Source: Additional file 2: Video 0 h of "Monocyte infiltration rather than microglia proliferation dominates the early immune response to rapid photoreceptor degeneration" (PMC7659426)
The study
The authors use mice lacking Arrestin-1, whose photoreceptors degenerate when dark-reared animals are put into ordinary light, and ask how resident microglia and blood-borne monocytes respond in the retina.

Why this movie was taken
It is the time point before light exposure (0 h) in a series; the same vessel was also to be filmed at later times. The animal is a living, isoflurane-anaesthetised adult Arr1-/- CCR2+/rfp mouse, in which RFP is expressed from the CCR2 promoter to mark monocytes. Imaging is by scanning laser ophthalmoscopy with 560 nm excitation; only RFP fluorescence is shown, pseudocoloured red, in a single panel. The field contains a retinal blood vessel, but its outline comes from a separate reflectance image not shown here. The methods give a field about 457-556 µm wide and 1.5 frames per second. The printed clock runs from 0 to 599 s; its match to the stated frame rate is unclear. There is no scale bar in the frames.

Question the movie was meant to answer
Before light exposure, are RFP-positive cells visible in the retina and its vessels, and if so, where are they and how do they move?

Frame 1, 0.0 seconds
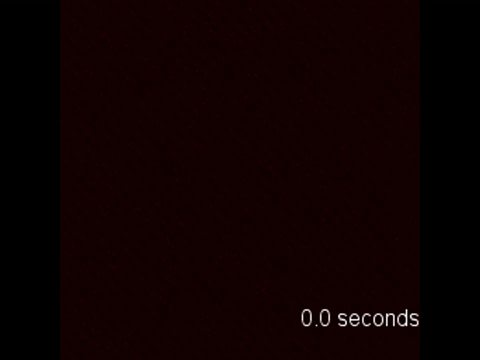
This is the retina of a living, dark-reared mouse whose rods lack Arrestin-1, the protein that normally binds light-activated, phosphorylated rhodopsin and ends its signalling. Without it, rhodopsin signals for far too long in ordinary light and the rods degenerate; darkness spares them. Resident microglia normally survey this tissue, while classical monocytes made in the bone marrow circulate in its vessels, largely kept out by the blood-retinal barrier. Monocytes carry CCR2, the receptor for CCL2, a chemokine that injured tissue can release to recruit them. Here the CCR2 promoter drives RFP, so monocytes should shine while microglia, which generally lack CCR2, stay dark. The experiment asks whether monocytes already occupy the retina or cling to its vessel walls before light damage begins.

At this moment the retina shows no recognisable RFP-positive cell: the field holds only faint, scattered specks smaller than a cell and close to the noise, and no line of signal traces the vessel. That fits a retina not yet recruiting monocytes, but one frame cannot exclude dim cells or cells outside the focal plane. Monocytes carried freely in the blood probably cross this field in a fraction of a second, so they could easily be missed between frames, whereas adherent or crawling cells should persist.

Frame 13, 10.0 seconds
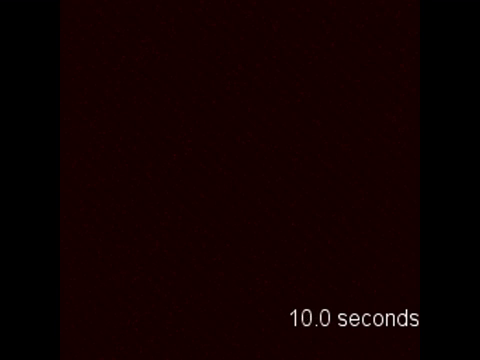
The retina still shows no bright RFP-positive monocyte, and nothing visibly rolls or crawls along a vessel in these ten seconds. Most specks change place from frame to frame, as noise does, and the slightly stronger grain toward the end is spread over the whole field, so it does not report cells arriving.

The retina is not quite empty, however. When these ten seconds are averaged, four faint sources stand clear of the grain, two near edges of the field and two farther in. Each is compact and roughly as wide as a cell, and each stays in place. They could be weakly labelled or out-of-focus cells at rest, or autofluorescent material; they are too faint to call monocytes.

In other vessels, crawling monocytes cover roughly 10 µm per minute, so one would move only a micrometre or two in this time and look still. A bright, adherent cell in focus should therefore have stayed visible, which makes its absence here more convincing than in the first frame alone.

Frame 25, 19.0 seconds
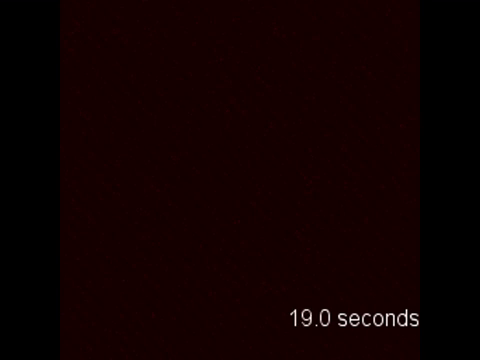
The retina still shows no bright RFP-positive monocyte in its tissue or along a vessel, so there is no clear sign yet of the adhesion that would come before entry into the tissue. The faint grain flickers without direction, and no spot advances along a consistent path from frame to frame. That also argues against bright rolling cells: in other vessels, leukocytes roll at tens of micrometres per second, slowly enough to appear in several successive frames here.

All four faint sources recur at the same places. They seem to come and go in single frames because they are close to the noise, but none visibly travels, which argues against cells carried in the blood. Autofluorescent material or out-of-focus resting cells remain possible, since a crawling cell would have shifted only about 3 µm since the start. They are too weak to count as monocytes.

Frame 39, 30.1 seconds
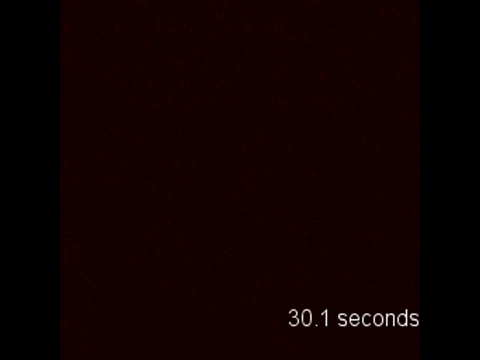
The retina still shows no bright RFP-positive monocyte, and none visibly rolls, crawls or arrives, after half a minute. The faint grain rearranges from frame to frame without forming a new persistent body or a path along a vessel. A bright monocyte crawling at the speed known from other vessels would have moved only about 5 µm since the start, so it should have stayed in view. Its continued absence fits endothelium that is probably not yet holding monocytes, although this movie does not measure adhesion molecules or CCL2.

The four faint sources remain where they were, so they are real structures and not chance grain. Successive images are about one second apart by the printed clock, so a bright cell rolling at tens of micrometres per second would appear in several of them, whereas a cell in free flow could still pass between two.

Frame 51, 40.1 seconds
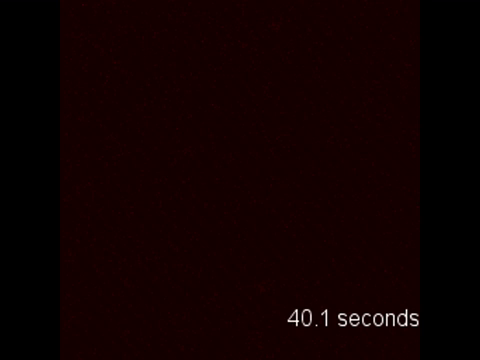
The retina still shows no bright RFP-positive monocyte, and nothing visibly rolls or arrives. The four faint sources persist without travelling. Averaging the first 40 seconds also brings out a slightly darker band crossing the field, probably the retinal vessel, whose blood would absorb the exciting light and hide the faint glow behind it. All four sources lie well outside that band, so they are unlikely to be cells stuck in this vessel.

Two still weaker, cell-sized sources sit close together at the vessel. One overlies the dark band and the other lies beside it, roughly 30 µm from its centre line. Either could be a dim cell in, against or near the wall, but their depth is unknown. Slow crawling is not excluded for any source: at the speed known from other vessels, a monocyte would have moved only about 7 µm in 40 seconds, less than its own width. Minutes of observation are needed to tell a crawling cell from a fixed source.

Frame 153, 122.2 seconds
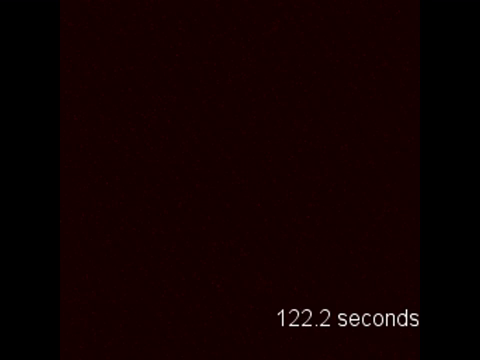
The retina still shows no bright RFP-positive monocyte after two minutes, and no cell visibly accumulates along a vessel or in the tissue. The four brighter of the faint sources stay in place to within about 2 µm and hold a steady average brightness, so their flicker from frame to frame is noise and not cells coming and going. A cell crawling steadily at the speed assumed earlier would have moved about 14 µm since 40 seconds, so these four are not steadily crawling. Resting or out-of-focus cells, or autofluorescent material, remain possible.

The weaker pair at the vessel also persists. Neither member has clearly moved yet.

That crawling speed comes mainly from non-classical, patrolling monocytes (PMC5742122). These carry little CCR2 and less RFP than classical monocytes (PMC2965160), so they may be too dim to see well here. The lack of bright cells therefore speaks mainly to classical monocytes, which are probably not being held here in numbers before light damage.

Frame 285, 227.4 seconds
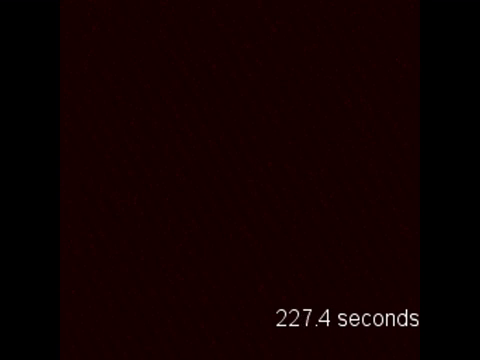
One faint cell beside the vessel has probably begun to crawl. Averaged over this interval, the source next to the dark vessel band lies about 8 to 10 µm from its place in the previous one, displaced along the vessel, while its neighbour over the band and the four brighter sources have not moved. Eye movement would have shifted them all, so this is independent, slow motility. Its RFP identity is unproven: it could be a weakly labelled monocyte or lymphocyte, since some NK and T cells also carry this reporter (PMC2965160), or an autofluorescent microglial or perivascular cell. No bright RFP-positive monocyte appears and none accumulates.

The 560 nm scanning light can itself activate some rhodopsin, whose signal these rods cannot end normally, so the imaged patch is probably no longer strictly dark. Even so, recruitment normally requires stressed tissue to make chemokines such as CCL2 and the vessel wall to capture monocytes, typically over hours. An otherwise unchanged retina is therefore expected over minutes, and says nothing about its later response to light damage.

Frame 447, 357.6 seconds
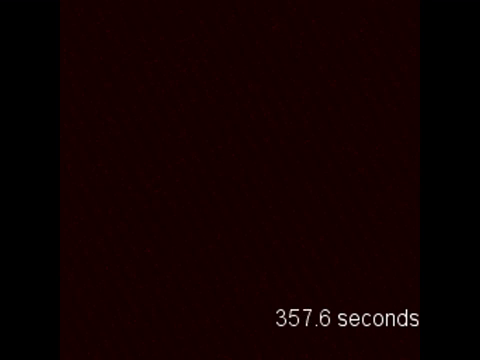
The faint cell beside the vessel keeps crawling. It has advanced another 6 to 7 µm and now lies roughly 16 to 20 µm from its starting place, still travelling along the vessel and not yet toward it, while its neighbour over the vessel band stays put. A pace near 4 µm per minute is slower than the 9 to 36 µm per minute reported for monocytes patrolling other vessels (PMC5742122). It could be a cell in a small parallel vessel, in the perivascular space or in the tissue; depth is not known.

The retina otherwise holds only the stationary faint sources. The four brighter ones keep their places and brightness, which strengthens the case for autofluorescent material or resting, weakly labelled cells. No bright RFP-positive monocyte accumulates. Loss of the receptor probably does not explain this: the mouse keeps one working copy of CCR2, so its monocytes should still be able to leave the marrow and respond to CCL2. An undamaged retina that offers little reason to stop is the likelier explanation.

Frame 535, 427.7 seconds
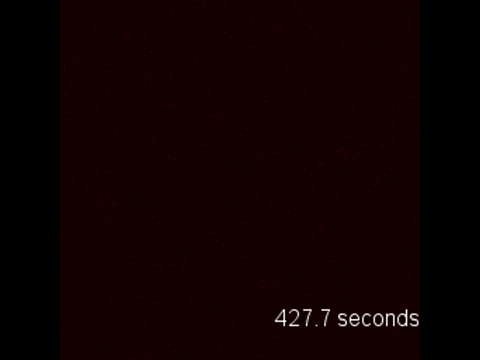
The retina still gathers no bright RFP-positive monocytes after seven minutes, while one faint cell goes on creeping beside the vessel. It has moved another 5 to 7 µm, for a total displacement of about 22 to 27 µm, and its motion so far runs mainly along the vessel. A cell that moves this slowly without gathering companions looks more like surveillance than recruitment, although that is a guess.

The other sources do not move. The four brighter ones stay within about 2 µm of their first positions, and the faint one over the vessel band also holds still. At the crawling speed assumed earlier, a cell would have covered roughly 65 µm since 40 seconds, so sustained crawling is very unlikely for them. A resting CCR2-positive cell cannot be separated here from autofluorescence or reflection; in another study, healthy retina of this reporter line held no detectable RFP-positive cells (PMC4603985). None of the sources brightens steadily, so the retina gives no sign that monocytes are collecting there before light damage.

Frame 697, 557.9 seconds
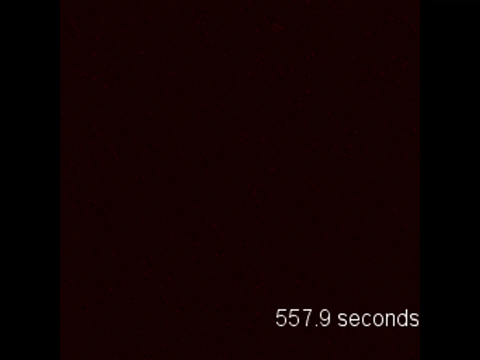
The faint crawling cell turns toward the vessel. Having moved mostly parallel to it, the cell travels another 5 to 7 µm and closes on the dark vessel band, and on the stationary source there, by several micrometres. It may be approaching the wall, or only passing above or below it, because depth is not resolved.

The retina otherwise still shows no bright RFP-positive monocyte after more than nine minutes, and none visibly arrives or accumulates. The four brighter fixed sources persist without travelling or changing brightness, whereas a steadily crawling cell would have added roughly 22 µm since the last note. Fixed material, a stationary reflection or resting cells remain the better reading for those.

The lack of bright cells does not mean that the blood lacks monocytes. A healthy mouse carries enough that many probably passed through this vessel during the recording, too fast to be captured as distinct cells. Capture on any scale is not evident before light damage: no brightly labelled classical monocyte is seen held at the vessel wall.

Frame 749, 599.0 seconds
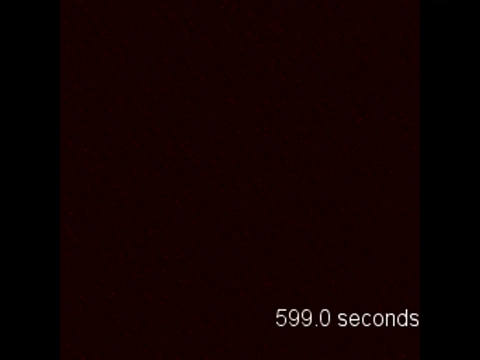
The retina ends its ten-minute baseline without a bright RFP-positive monocyte, and none visibly rolls or accumulates. The one faint crawling cell has moved a further 7 to 9 µm and reached the edge of the dark vessel band, close to the stationary source lying over it. Over the recording it has covered 29 to 36 µm in a straight line, near 4 µm per minute, first along the vessel and then toward it. Whether it is an RFP-positive cell meeting the wall, or another motile cell passing at a different depth, cannot be decided.

The four brighter sources end where they began, whereas steady crawling at the assumed speed would have covered over 90 µm since 40 seconds. Fixed material, a stationary reflection or resting, weakly labelled cells still cannot be separated.

The likeliest reading is that, before light damage, intact rods and quiet endothelium give classical monocytes little cause to stop, though this is one field at one focus. Cells appearing in this vessel later would show whether light-induced degeneration changes that.

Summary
Rods without Arrestin-1 cannot properly end signalling by light-activated rhodopsin, so ordinary light kills them while darkness spares them. Injured retina can release CCL2, and CCR2-bearing classical monocytes can respond by sticking to vessel walls and entering the tissue. In this movie, taken before damaging light, that sequence does not visibly begin. From 0 to 599 seconds no bright RFP-positive monocyte is seen, and none rolls, arrives or accumulates.

The retina is dim but not empty. Four faint, cell-sized sources away from the vessel keep their places and brightness for ten minutes; their flicker is noise. Averaging also shows a dark band, probably the vessel, with a fifth, weaker source fixed over it. Beside it, one equally faint cell crawls: after about two minutes it moves along the vessel, then from about seven minutes toward it, covering 29 to 36 µm in all at roughly 4 µm per minute. Probably, intact rods and quiet endothelium give monocytes little cause to stop.

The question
The movie answers partly. Before light exposure there is no population of bright RFP-positive cells in the retina or vessel. What remains is a few faint sources of uncertain identity: most are stationary and in tissue, one is stationary over the vessel band, and one creeps beside the vessel to its edge between about 120 and 599 seconds.

Detection is not the main limit for bright cells: in the 24-hour movie of this vessel, adherent RFP-positive cells are obvious, although display scaling may differ. The authors describe fleeting RFP-positive cells at 0 hours, but no brief passage here can be told from noise. Freely flowing, dim or out-of-focus cells could be missed. The vessel is located only by its shadow, so inside and outside cannot be firmly separated.

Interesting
One faint cell crawls beside the vessel, more slowly than the 9 to 36 µm per minute reported for patrolling monocytes elsewhere (PMC5742122). I am fairly sure that it moves, because its neighbours do not, but unsure what it is: a weakly labelled monocyte, an RFP-positive lymphocyte (PMC2965160), or an autofluorescent microglial or perivascular cell. Imaging RFP-negative littermates, adding a vessel dye, and staining the same field for RFP and myeloid markers would separate these.

Several sources stay put for ten minutes, although another study found no CCR2-RFP cells in undamaged retina (PMC4603985). Autofluorescent debris or reflections are therefore likely, with resting cells possible; my confidence is low. The same littermate controls, and following these sources for days, would test this.

Ten minutes of scanning recruits no visible monocytes, although 560 nm light can activate rhodopsin that these rods cannot silence normally. Either the dose is too small or recruitment needs hours; the second is expected from other work. I am moderately sure of the absence, not of its cause. Re-imaging scanned and unscanned patches hours later, with CCL2 staining, would test this.

